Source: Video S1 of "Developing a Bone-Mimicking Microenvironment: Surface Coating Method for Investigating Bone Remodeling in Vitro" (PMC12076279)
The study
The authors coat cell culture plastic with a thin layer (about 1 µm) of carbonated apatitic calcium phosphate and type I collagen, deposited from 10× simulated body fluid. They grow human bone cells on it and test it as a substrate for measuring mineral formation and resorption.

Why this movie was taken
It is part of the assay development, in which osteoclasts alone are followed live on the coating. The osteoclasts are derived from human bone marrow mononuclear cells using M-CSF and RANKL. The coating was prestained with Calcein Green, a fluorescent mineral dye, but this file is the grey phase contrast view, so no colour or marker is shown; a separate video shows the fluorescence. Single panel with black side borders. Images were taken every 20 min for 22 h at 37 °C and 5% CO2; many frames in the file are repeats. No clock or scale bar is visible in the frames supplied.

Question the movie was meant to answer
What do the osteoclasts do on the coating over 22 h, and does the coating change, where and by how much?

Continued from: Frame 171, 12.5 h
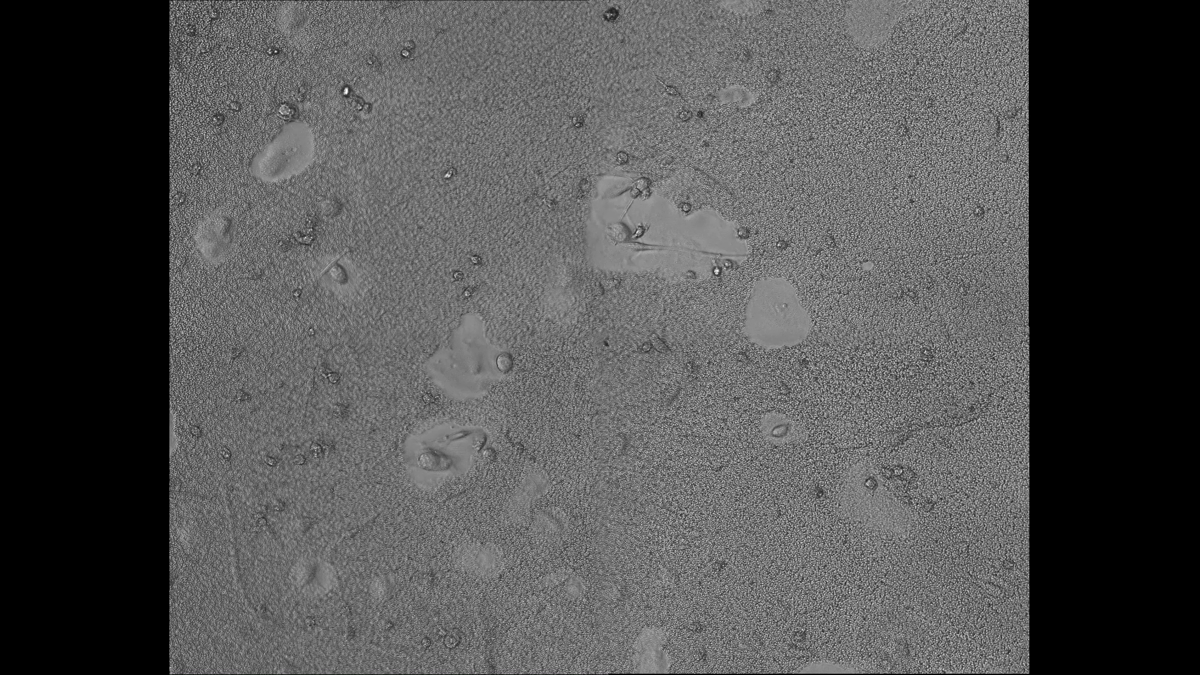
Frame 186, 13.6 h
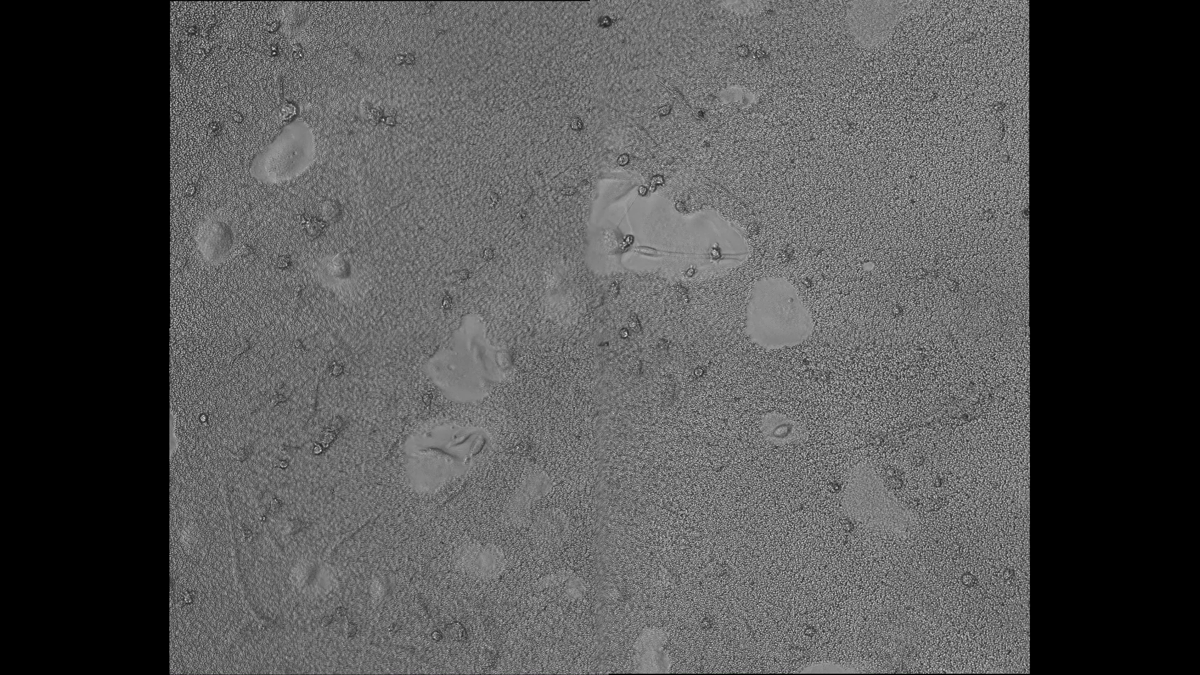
The osteoclasts pass through another flattening phase while several resorption fronts advance by a few percent. In the broad lower patch, the oval body lasts to 12.8 h, then flattens by 13.2 h into folded ridges beside the curved slender cell, and smooth ground pushes out at the lower left. The narrow-necked patch extends downward. The rounded cell at its right margin also flattens by 13.2 h, and the ground at its site looks mostly smooth, which could be coating removed beneath it or simply its spread body.

In the joined pair, the main body loses its sharp outline while its upper strand persists, and a spindle-shaped swelling develops along the taut lower process. Calcein falls steeply beneath the lower-left corner, so the cell is dissolving coating there as it flattens. A small round cell climbs from the lower margin onto the process by 12.8 h and stays on it, so the process can support cell contact, without evident fusion.

A small round cell crosses the lower-right zone and leaves by 13.2 h. Fine grain remains across the zone as it grows smoother and calcein keeps falling, showing coating nearly but not fully removed. The isolated oval patch and its neighbour with the pale halo change little.

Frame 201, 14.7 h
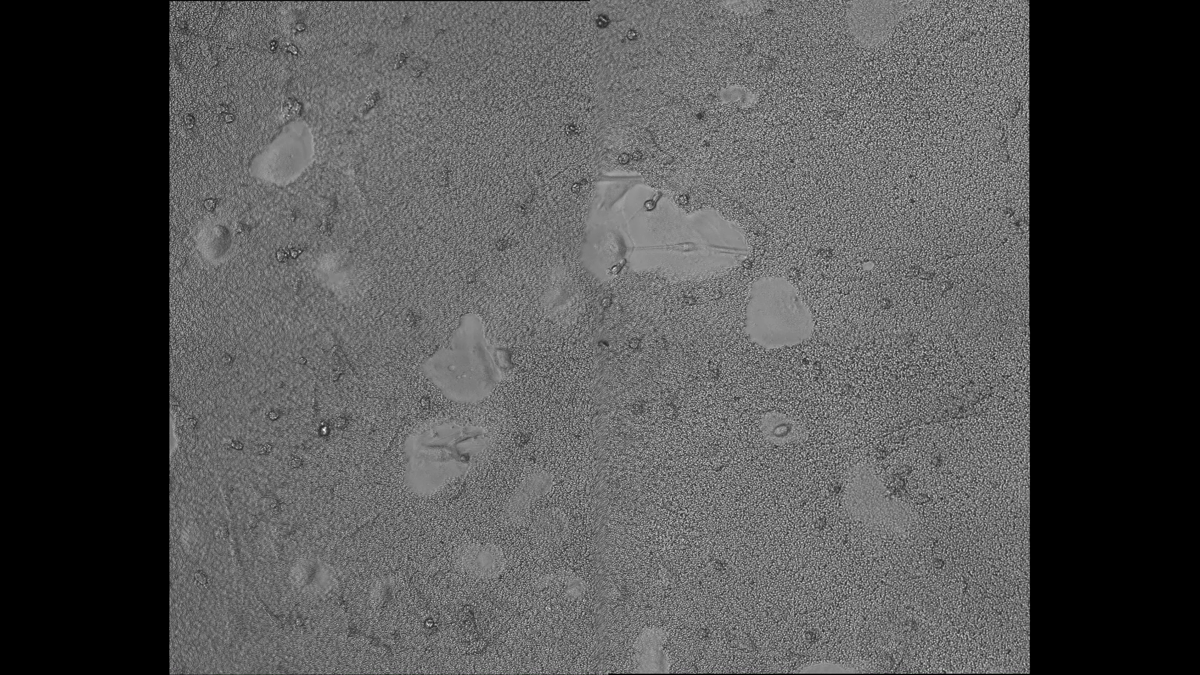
The osteoclast in the joined pair reorganizes along its tension lines, and its lower-left margin advances in a true resorption front. Smooth ground bulges convexly across the tile seam, so the seam no longer explains that border, and calcein drops sharply beneath the bulge. The cell therefore dissolves the ground it spreads over within about three hours. The broad lower patch likewise enlarges at its lower left, and the narrow-necked patch gains a few percent.

The spindle-shaped swelling moves steadily toward the right tip along the taut process. It is probably a nucleus or cytoplasm carried inside the process, or a slender cell gliding along it. A small round cell enters from the upper margin by 14.3 h and crawls inward with a trailing tail beside the strand, while a pair leaves the main body for the lower margin.

In the broad lower patch, the curved slender cell is replaced by branching ridges with a small cell at one end. The rounded cell at the narrow-necked patch's right margin regains its outline, so its flattening was reversible and says nothing about removal. The isolated oval patch changes little over this hour.

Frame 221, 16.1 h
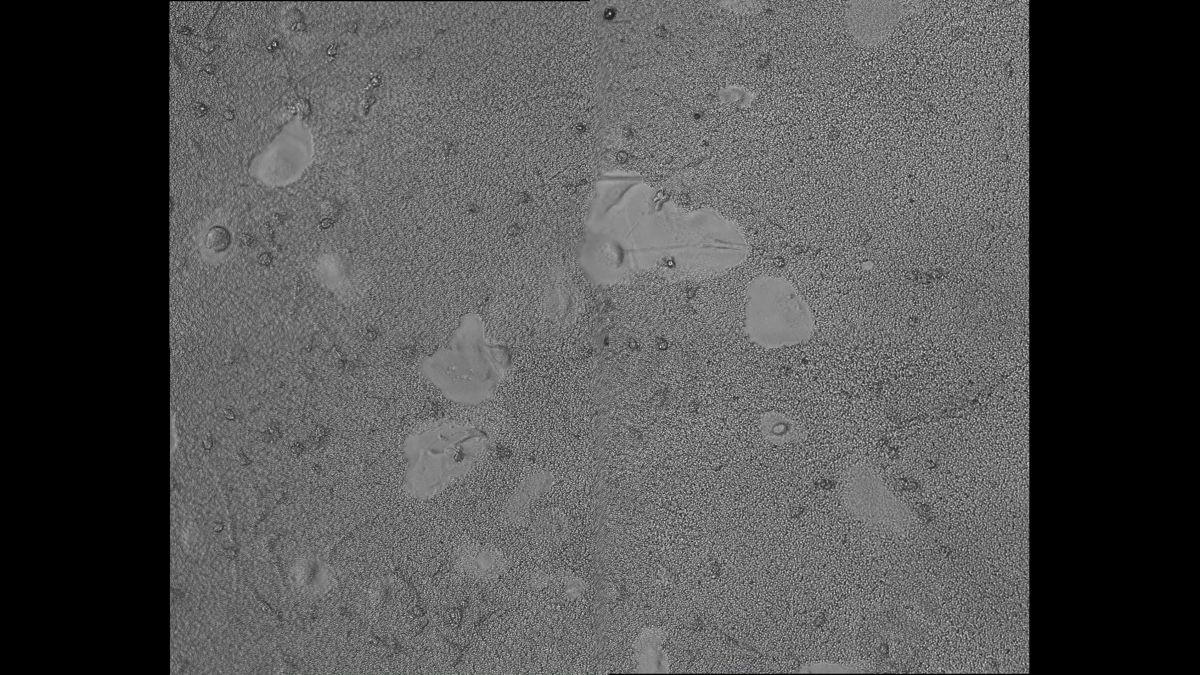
The osteoclast in the joined pair gathers its contents into a tight dome by 16.1 h while its lower-left front pushes outward, adding about 8% to the patch's calcein-poor area. Smooth ground and dye loss coincide there, so resorption is advancing beneath or beside the contracted body. The swelling on the taut process slides to the right tip and spreads into thin parallel lines, consistent with cargo or a gliding cell reaching the anchored end. One small cell crawls along the patch's lower side.

The isolated oval patch creeps farther right, by about 3%, with its left border fixed. The narrow-necked and broad patches also grow slightly. In the upper-left patch, the convex upper margin draws into a point below the small cells, favoring a tethered lamella there, while its lower edge starts to move out again.

At far left, an osteoclast-like cell rounds up by 15.9 h inside a pale ring. Calcein was low there from the start and the zone does not expand, so the ring is coating thinned earlier, although phase halo contributes. In the narrow-necked patch, the margin cell flattens again while a row of small bumps becomes clearer, possibly nuclei or vacuoles of a very flat resident cell.

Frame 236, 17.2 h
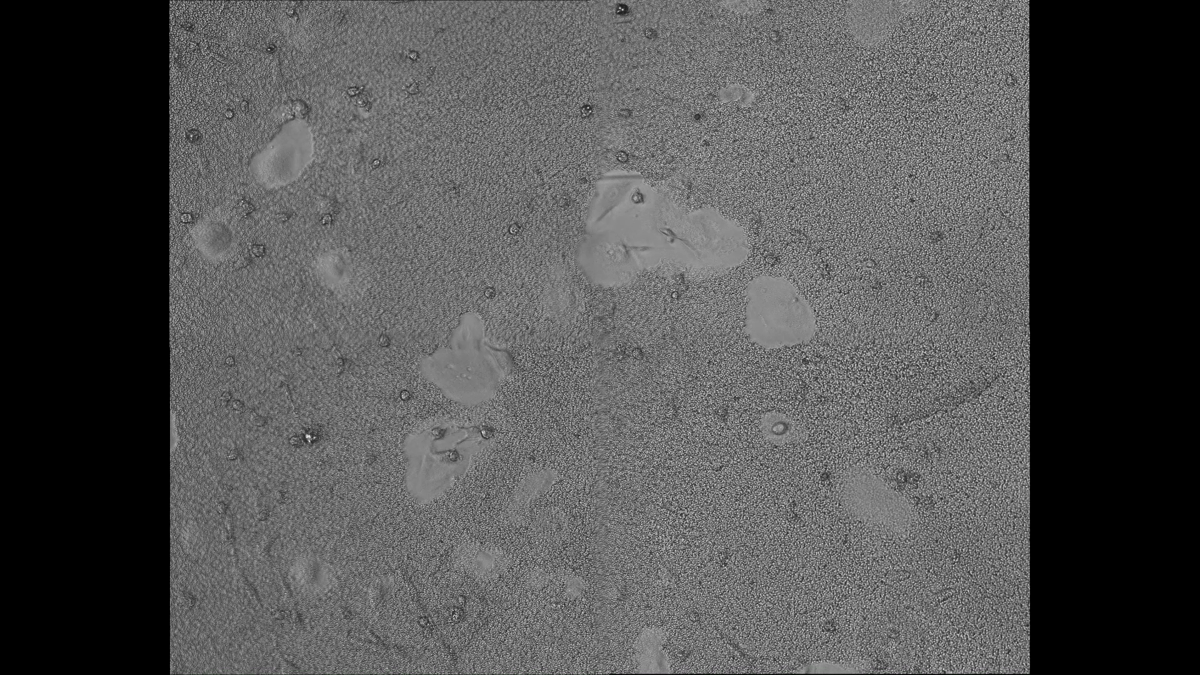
The osteoclast in the joined pair appears to release its long anchor, testing what lay beneath. By 16.9 h its taut process breaks up between the main body and the right tip, and by 17.2 h the lines at the tip are gone, leaving a short stub near the body and a small tailed cell mid-patch. The right tip stays smooth with an unchanged edge, strengthening the case that coating there is truly gone. Near the neck and along the lower right margin, however, fine grain now shows. The lower right margin still holds about half its calcein, so the lamella had hidden residual, only partly dissolved coating. The main body flattens from its dome into a vesicular-looking spot, while the left bulge persists.

In the upper-left patch the drawn-out point rounds off, supporting a tethered lamella. The far-left cell flattens by 16.9 h, so its rounding was reversible. In the broad patch, three small cells sit along the ridges, and grain returns near the right shoulder as a lamella retracts. That ground was already low in calcein at the start, so this is partly demineralized coating left behind, not intact mineral. The isolated oval patch changes by only a percent or two.

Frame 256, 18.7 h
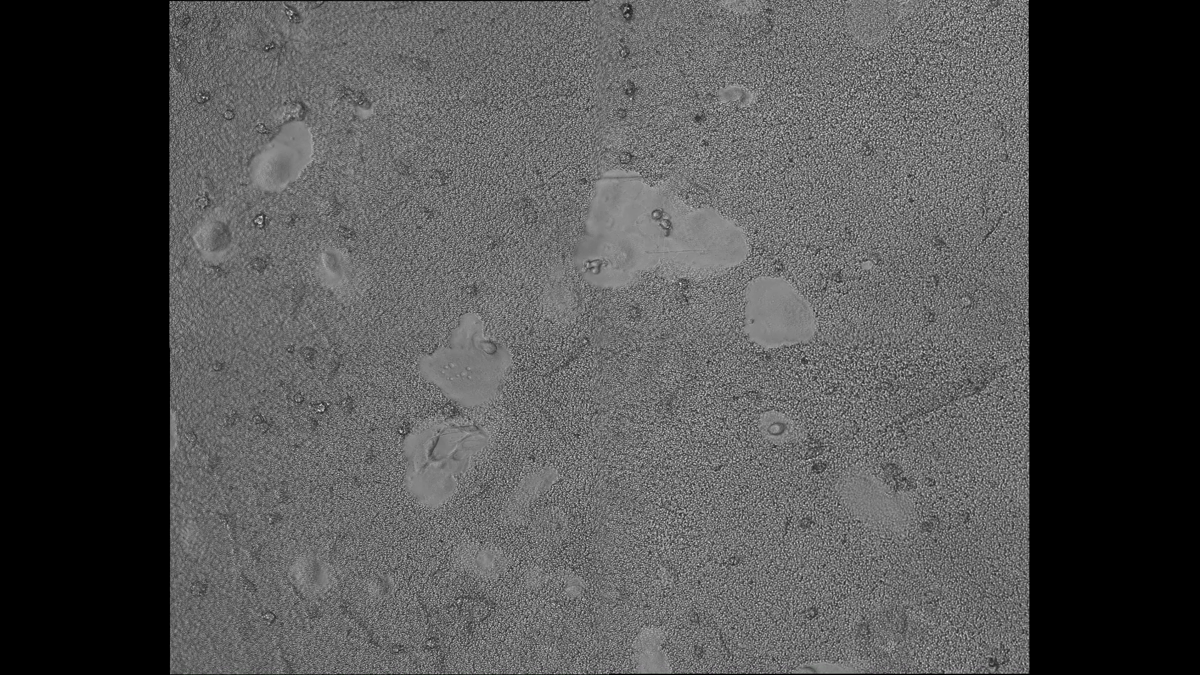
The osteoclasts switch shape again while two fronts advance and one cell appears to withdraw. The broad patch pushes out a lower lobe and the upper-left patch extends its lower margin, each by about 6 to 11%, with calcein falling in both places. At the upper right edge, the long-smooth zone turns grainy, but its calcein stays low. Its osteoclast has probably left, and grain alone does not mean intact mineral.

At far left, one cell domes up sharply by 18.5 h with a small bulge beside it, either a bleb or a touching cell, that is no longer distinct by 18.7 h. Its right-hand neighbour gathers into a sharp oval body by 18.5 h, and the pale, faintly grained zone around it barely changes, favouring locally thinned coating over a purely phase halo.

In the joined pair, the stub and folds fade, leaving mostly smooth ground. A small round cell descends to the tailed one by 18.5 h, and they stay distinct. A faint line toward the right tip means some of the anchor may have persisted or re-formed. The left bulge persists under the small cells now sitting on it.

The broad patch's small cells disperse by 18.0 h, exposing curved, branching ridges. In the narrow-necked patch, the margin cell rounds up and shrinks back as smooth ground widens at the right, and the bumps sharpen.

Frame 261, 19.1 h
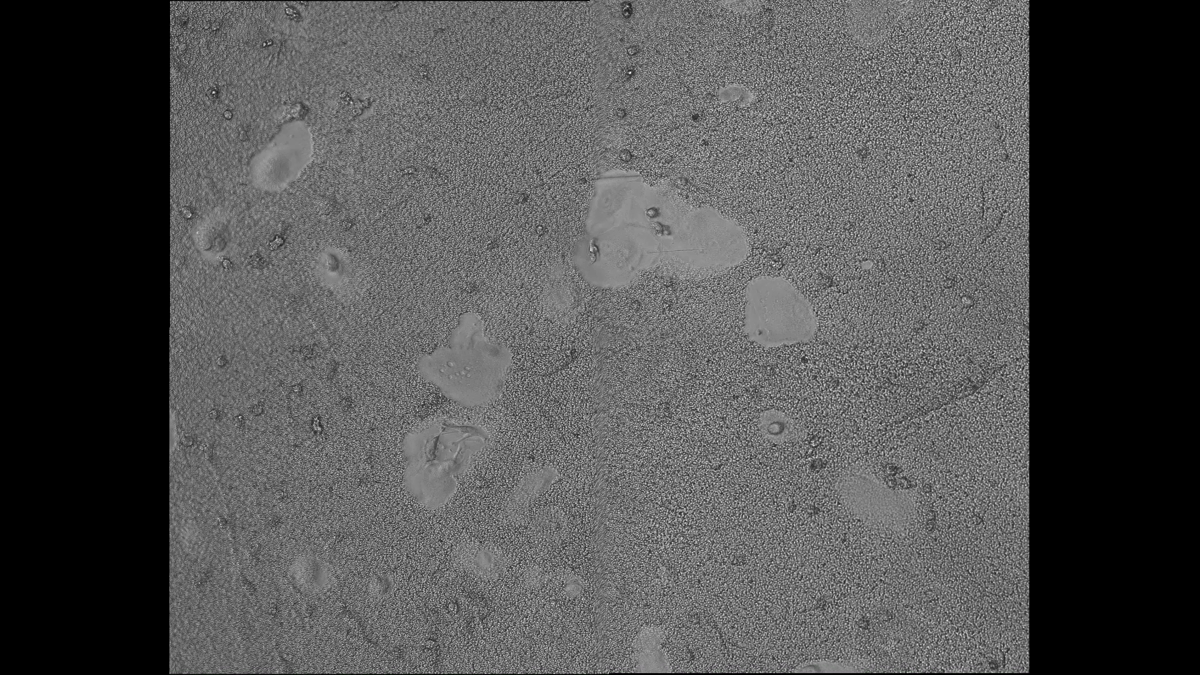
The osteoclasts run through another quick, unsynchronised shape change, with no clear new clearing. At far left, the smooth dome slackens into a flatter, lumpy body, while its right-hand neighbour contracts further into a compact knob at one end of its pale zone. The vacated part of that zone stays pale with faint grain. This supports coating thinned but not stripped, although a thin lamella could remain there.

In the joined pair, folds and curved ridges reappear across the left half, so a thin osteoclast probably still occupies it. The small cells at the left bulge move inward and the smooth, convex margin is clear again. This favours a small lasting advance, but the resident cell may still line it. The two small cells mid-patch stay distinct, without fusion.

The narrow-necked patch's margin cell flattens again; the bumps persist with slight rearrangement, fitting contents of a living, flat cell. In the broad patch, ridges sharpen into an arching fold. The isolated oval patch holds its border.

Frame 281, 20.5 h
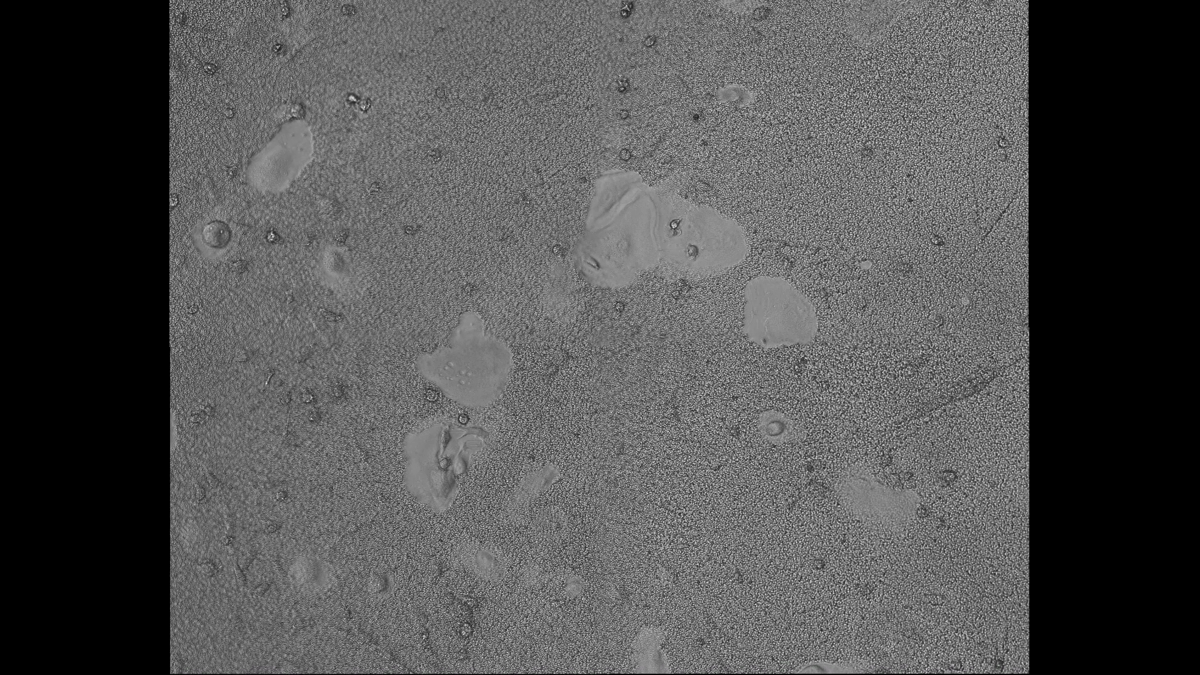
The osteoclasts continue their unsynchronised contraction and spreading, with slow resorption at a few margins. At far left, the slack, lumpy cell pulls up progressively from 19.6 h into a sharply outlined dome by 20.3 h and stays rounded at 20.5 h, while its right-hand neighbour broadens and flattens. Actomyosin tension and loosened adhesion could produce the rounding. The pale ring around the dome remains, as expected for thinned coating, though phase halo still contributes.

In the joined pair, the folds sharpen into long, curved ridges across the left half, so a thin osteoclast probably still occupies it. Oblique shading develops inside the left bulge, probably a fold as the cell pulls inward, but the border holds and calcein beneath stays near zero, so the advance there is lasting. The two small cells separate and crawl into the right half, again without fusion.

The upper-left patch extends its lower edge and the isolated oval patch its right edge by about 3%, both with calcein loss. In the broad patch, the arching fold collapses into an upright ridge with a rounded knob as the lower lobe reaches farther out and the right side stays grainy. The narrow-necked patch keeps its bumps.

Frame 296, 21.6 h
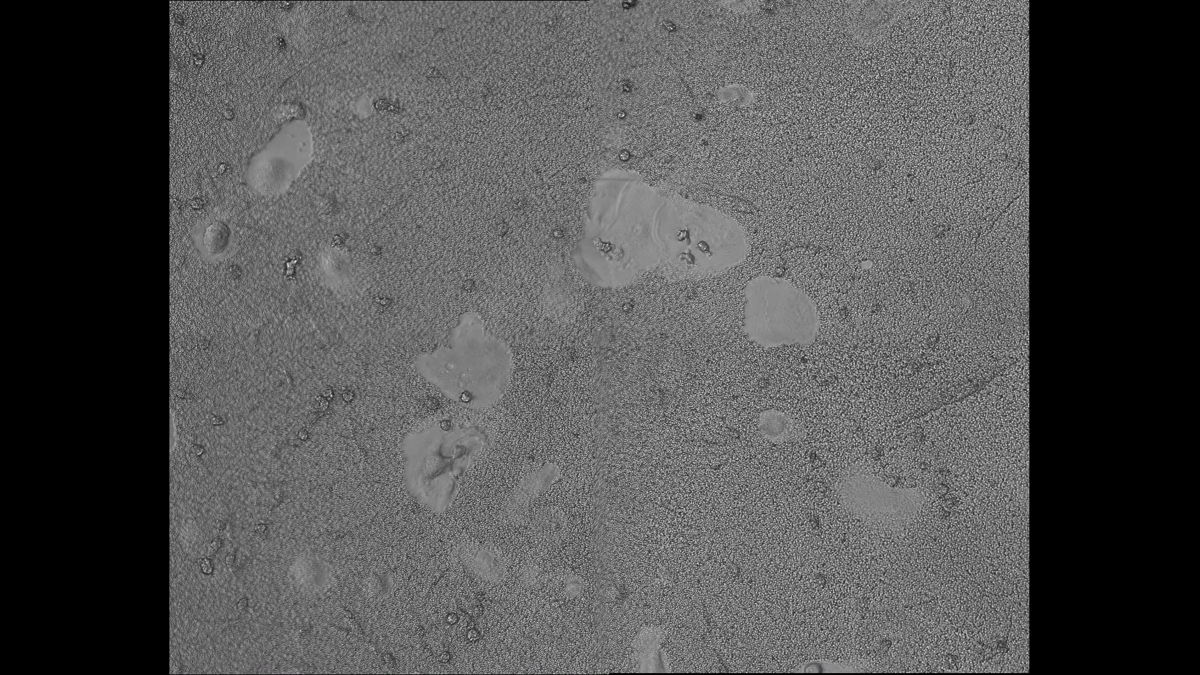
The osteoclasts keep shifting between raised and flat shapes to the end, while resorption continues at two edges. In the joined pair, the curved ridges straighten and fade by 21.6 h, probably as tension eases, while the left half stays mostly smooth. A process loops over granular coating beyond the right half's upper edge without visibly stripping it. Two small cells there become three without evident fusion.

In the upper-left patch, a raised body gathers in the lower half, beside the margin that is still moving outward and losing calcein, so the cell is probably resorbing on that side. The isolated oval patch gains another 2% at its right. The far-left dome becomes narrower. The rounded cell below the isolated oval patch flattens, and its pale surround hardly expands in this hour. In the broad patch, the upright ridge folds into a star.

Near the upper left, small cells move aside and uncover a smooth spot that calcein shows was already cleared at the start. Over the whole movie, mineral loss stays local but is not static: existing patches extend mostly to one side, and at lower right an osteoclast clears fresh coating beside its old site.

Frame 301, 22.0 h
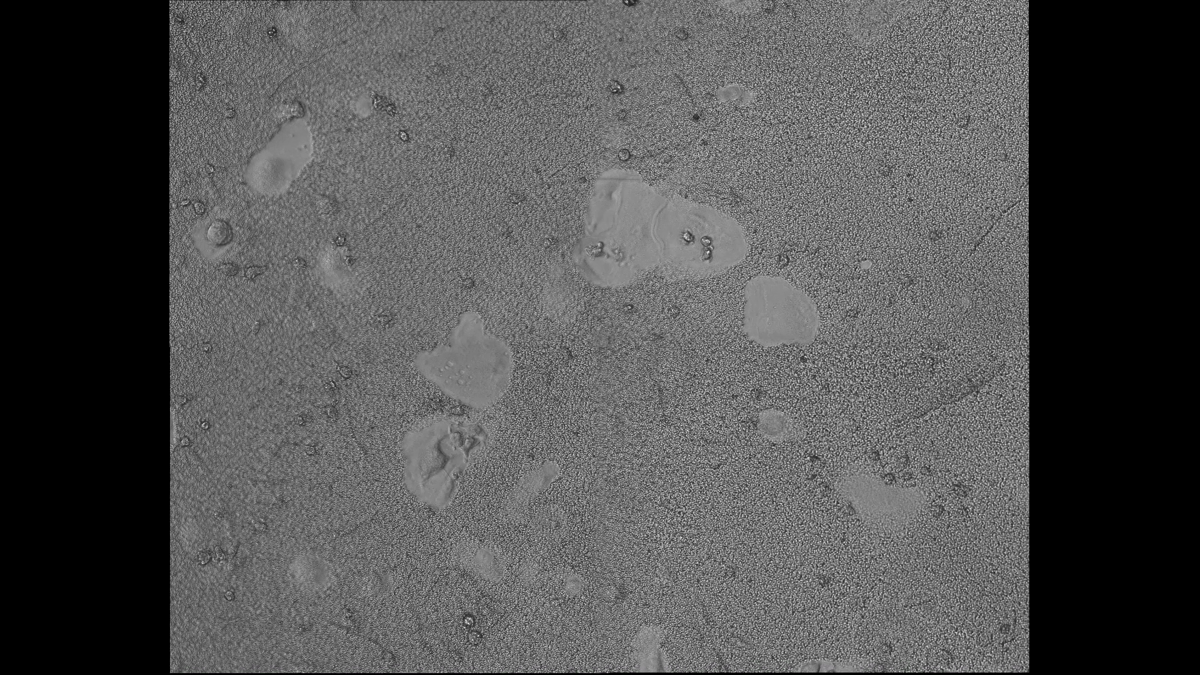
The osteoclasts end the recording still changing shape, with no resorption advance resolvable in this short last interval. In the broad patch, the star of ridges thickens into a curved fold with rounded lobes toward the upper right margin, probably through actomyosin contraction, while the patch outline barely moves. The far-left dome becomes rounder inside a pale, angular skirt. Calcein was low there from the start, so the skirt is mainly coating thinned earlier, perhaps with a thin lamella still anchored on it.

In the narrow-necked patch, the small cell at the lower margin leaves and the ground beneath it is smooth. The bumps are now more numerous and some are smaller, which favours vacuoles over nuclei, although flattening could also reveal more of them. In the joined pair, the left-half ridges stay faint and the three small cells on the right rearrange without evident fusion.

The smooth spot near the upper left stays clear of grain with no cell body on it, as expected for ground stripped before the recording. The isolated oval patch keeps its border over these 20 min, so any continuing mineral loss is too slow or too shallow to resolve here.

